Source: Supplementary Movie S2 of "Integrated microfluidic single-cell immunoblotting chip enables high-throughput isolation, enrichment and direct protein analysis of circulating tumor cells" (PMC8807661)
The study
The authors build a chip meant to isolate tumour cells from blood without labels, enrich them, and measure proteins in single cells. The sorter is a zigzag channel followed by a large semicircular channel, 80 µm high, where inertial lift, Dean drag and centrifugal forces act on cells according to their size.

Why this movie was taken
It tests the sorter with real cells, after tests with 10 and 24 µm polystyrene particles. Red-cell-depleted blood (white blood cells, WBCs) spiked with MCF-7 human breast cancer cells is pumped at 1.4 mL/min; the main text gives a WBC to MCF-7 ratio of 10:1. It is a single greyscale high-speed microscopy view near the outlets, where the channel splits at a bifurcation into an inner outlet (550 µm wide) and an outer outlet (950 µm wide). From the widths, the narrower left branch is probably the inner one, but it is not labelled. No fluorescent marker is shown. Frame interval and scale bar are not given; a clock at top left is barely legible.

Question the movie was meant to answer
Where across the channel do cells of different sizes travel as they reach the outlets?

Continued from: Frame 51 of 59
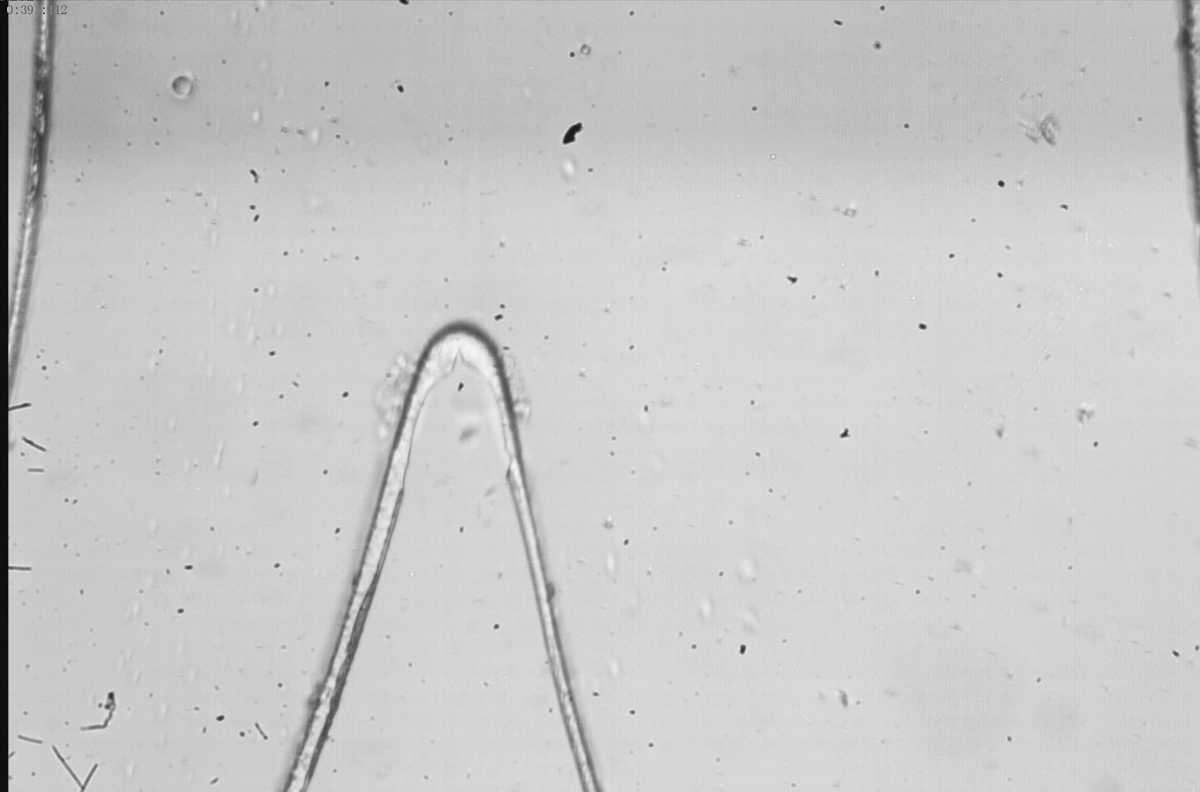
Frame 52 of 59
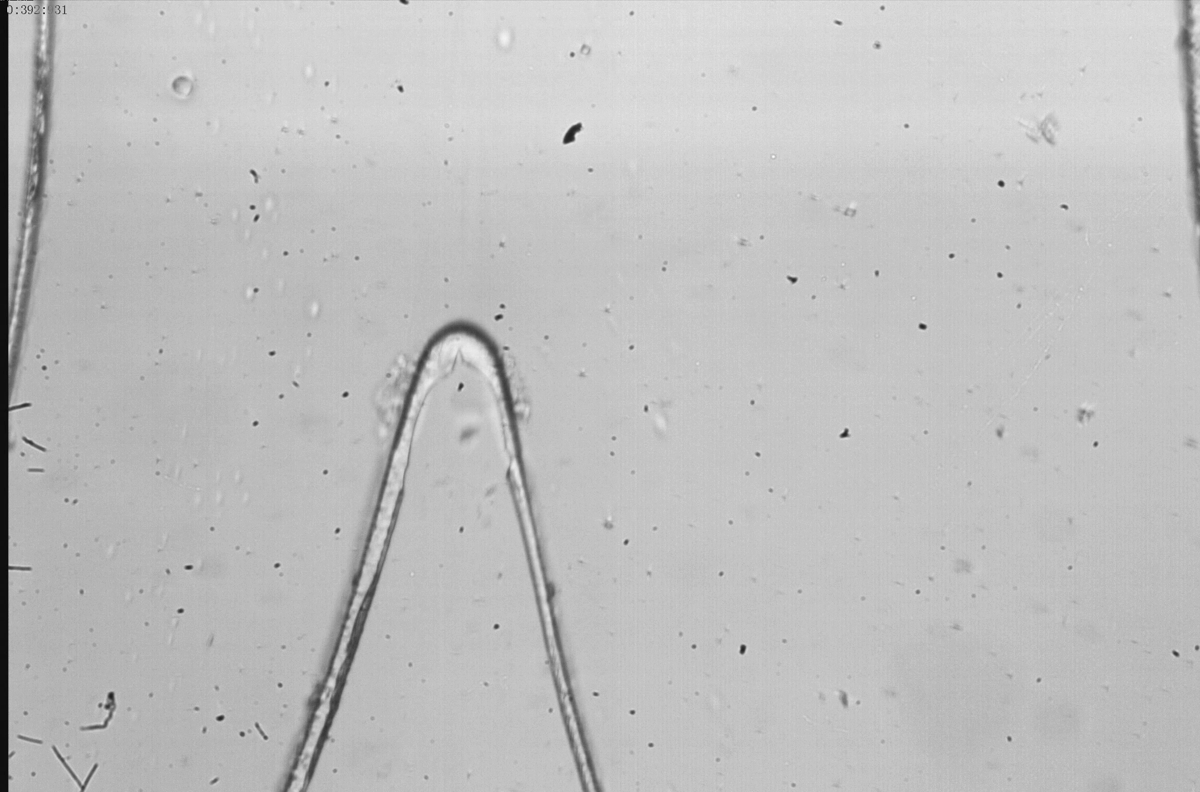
The lull in the wide branch deepens while two fairly bright cells commit to the narrow branch, so the two streams again vary partly independently. The pair I left undecided moved nearly straight downstream, keeping its sideways spacing, and is now level with the divider tip but well clear of it on the narrow side. These could be larger white cells, or small MCF-7 cells lost to this outlet; brightness cannot separate them.

Both advanced about two-thirds as far as the large cell that ran down the wider branch over the same interval. Since they kept nearly the same pace, slower streams are a likelier cause than chance differences in depth, and the lag begins before the branches fully part. The paper's bead run at the same flow rate agrees: 10 µm beads in this lane travel nearly as fast as the wide side well upstream, then slow to about 70% of it near the fork.

Small cells, probably white cells, form a loose band set away from the divider, which refines my earlier "scattered" description. Another large cell, probably MCF-7, enters just wide-side of the tip's line, nearer the divider than its predecessor; its outlet remains unseen.

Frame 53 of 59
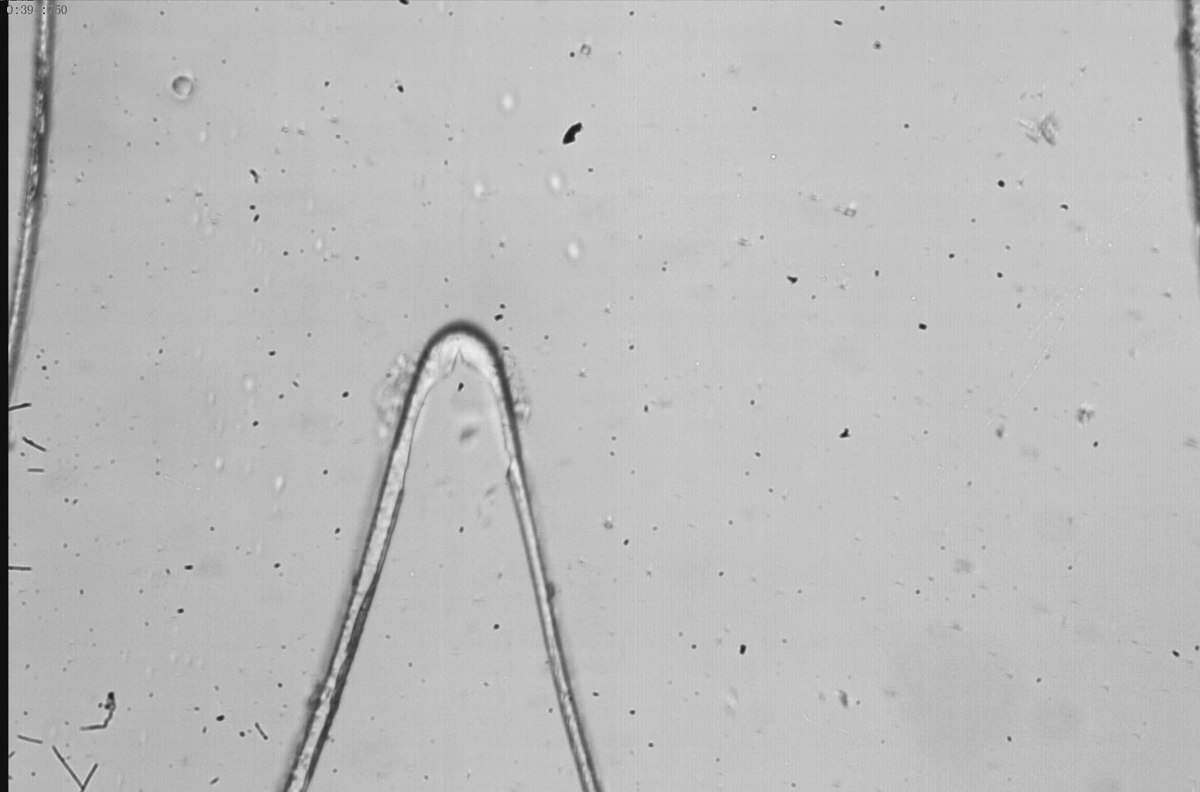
The fork finishes routing the two fairly bright cells into the narrow branch, while the lull on the wide side ends. The pair has moved down past the divider tip, turning parallel to the divider and keeping almost the same spacing, so its entry into that branch is now clear. A third, somewhat fainter cell follows slightly farther upstream at a similar pace. Three cells sharing that speed make slower streams more convincing than chance depth. The large cell in the wide branch, now faint, went about two-thirds as far again. All three could be larger white cells, or MCF-7 lost to the wrong outlet.

Four bright cells now approach the fork, probably MCF-7 with possible white cells. The two farthest out lie clearly wide-side of the tip; one of them may be the large cell that entered last, though this match is tentative. Another is almost in line with the tip. By the curved dividing streamline, it should go wide, but its outlet is not yet shown.

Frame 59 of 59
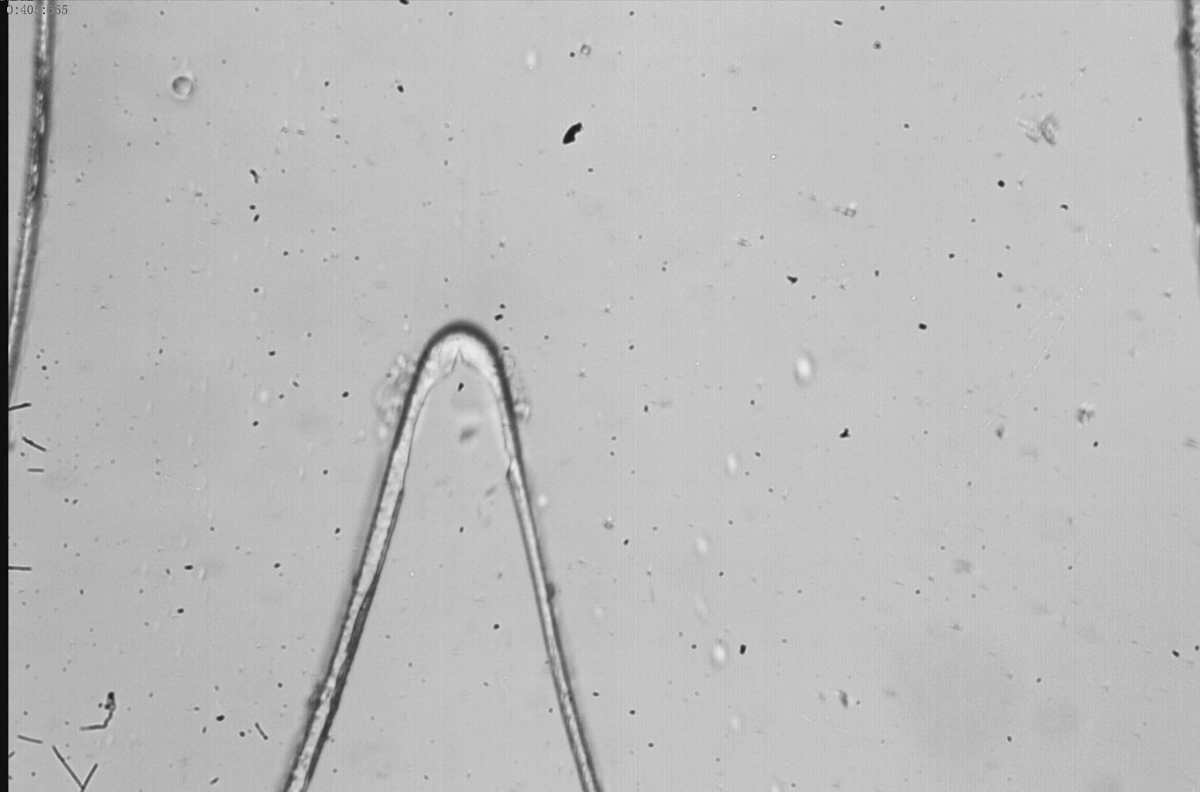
The sorter ends as it has run throughout, with size biasing a cell's lane without fixing it. All four cells approaching last time, including the one almost in line with the tip, drained into the wide branch. A close trio aligned with the tip then bent around its wide side, further support for the curved dividing streamline.

Two large cells, probably MCF-7, crossed farther out; one stayed elongated past the fork, nearly three times longer than wide beside a round neighbour, again favouring a deformed cell or doublet over blur. A final burst holds its formation down the wide branch. The large round cell following it runs farthest out, as size-dependent focusing predicts. A small cell hugs the divider: it came in well to the narrow side of the tip's line, crept around the tip at about two-fifths of the usual speed and went wide, as expected on a path that skirts the stagnation point.

The feed is now sparse, and the narrow branch shows only faint cells, probably white cells. Overall, larger cells mostly travel wide and smaller ones populate both sides. This supports MCF-7 enrichment, but without a marker it cannot measure recovery or purity.

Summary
The sorter carries white blood cells and MCF-7 cells passively to a fork, where the lane each cell already occupies sets its outlet. Inertial and Dean forces presumably set the lanes upstream, out of view. The clock, read as milliseconds, gives 1.82 ms per frame and a movie of about 0.106 s.

From the start, large bright cells (probably MCF-7) entered the wider branch in a loose file, while small faint cells (probably white cells) fed the narrower one. Cells mostly kept their formation past the fork (frames 17-18, about 30 ms; frames 36-37, about 65 ms), with no visible migration between lanes. Supply came in bursts, heaviest at frames 26-27 (about 46-47 ms), with a lull in large cells at frames 51-52 (about 91-93 ms). Apparent surges of faint cells at frames 35 and 51 coincide with sudden lighting changes and mostly reflect visibility. The wider branch repeatedly drew in cells approaching on the narrow side of the divider tip (frames 3, 34, 36 and 59), so the dividing streamline curves. Two fairly bright cells took the narrow branch by frame 53 (about 95 ms). By frame 59 few cells were arriving.

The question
The movie answers this partly. The brightest, largest-looking cells travel just wide of the divider and leave by the wider, probably outer, branch, using its inner part near the fork (frames 1, 12, 17-18 and 59). Of about 150 such cells followed past the tip, one went narrow (frame 45). Small, faint cells populate the narrower, probably inner, branch, in a loose band rather than a file (frames 50 and 52). The paper's bead movie, at the same flow rate, supports a size basis: 10 µm beads run mostly in the same lane as the faint cells, and the few 24 µm beads in that of the bright ones.

The lanes overlap. Smaller bright cells also went wide (frames 4 and 27), and some moderately bright ones went narrow (frames 45, 52-53). The dividing streamline lies about 5-10% of the channel width to the narrow side of the tip's line (frame 45), and narrow-branch cells move at about three-fifths of wide-branch speed. Size only weakly ranked cells within the wide branch (frames 34 and 50). With no marker, identity is inferred from size and brightness, and brightness also depends on focus. Recovery and purity therefore cannot be measured.

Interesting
Clumps and touching pairs travelled as units (frames 12, 34-35 and 45). They could be incompletely dissociated MCF-7 cells or aggregates containing white cells, which could mis-sort and spoil single-cell assays. In other work, the neutrophil protease cathepsin G induces E-cadherin-dependent aggregation of MCF-7 cells [PMC3996324]; whether it acted in this sample is unknown. Clumping is fairly certain. Adhesion is less so, because each was followed for only a few milliseconds, and a rosette and a chain opened (frames 11 and 50). Test: stain for EpCAM and CD45, and compare with calcium-chelated samples.

Some large bodies stayed elongated beside round neighbours (frames 4, 37 and 59), about three to four times longer than wide against about 1.5. One showed two lobes (frame 3), favouring touching pairs, but soft cells deformed by shear remain possible for the others. Confidence in the elongation is high, and in its cause moderate to low. Test: use nuclear dye and shorter exposures, then soften cells with latrunculin or stiffen them by fixation.

A few fairly bright cells entered the narrow branch more slowly than the large cells in the wide one (frames 45, 52-53). Beads also slow there, so the lag probably belongs to the streams and not the cells. They may be large white cells, such as monocytes, or small MCF-7 cells that would be lost. Confidence in the route is high and in identity low. Test: run each population separately with fluorescent labels, then size and count both outlets.

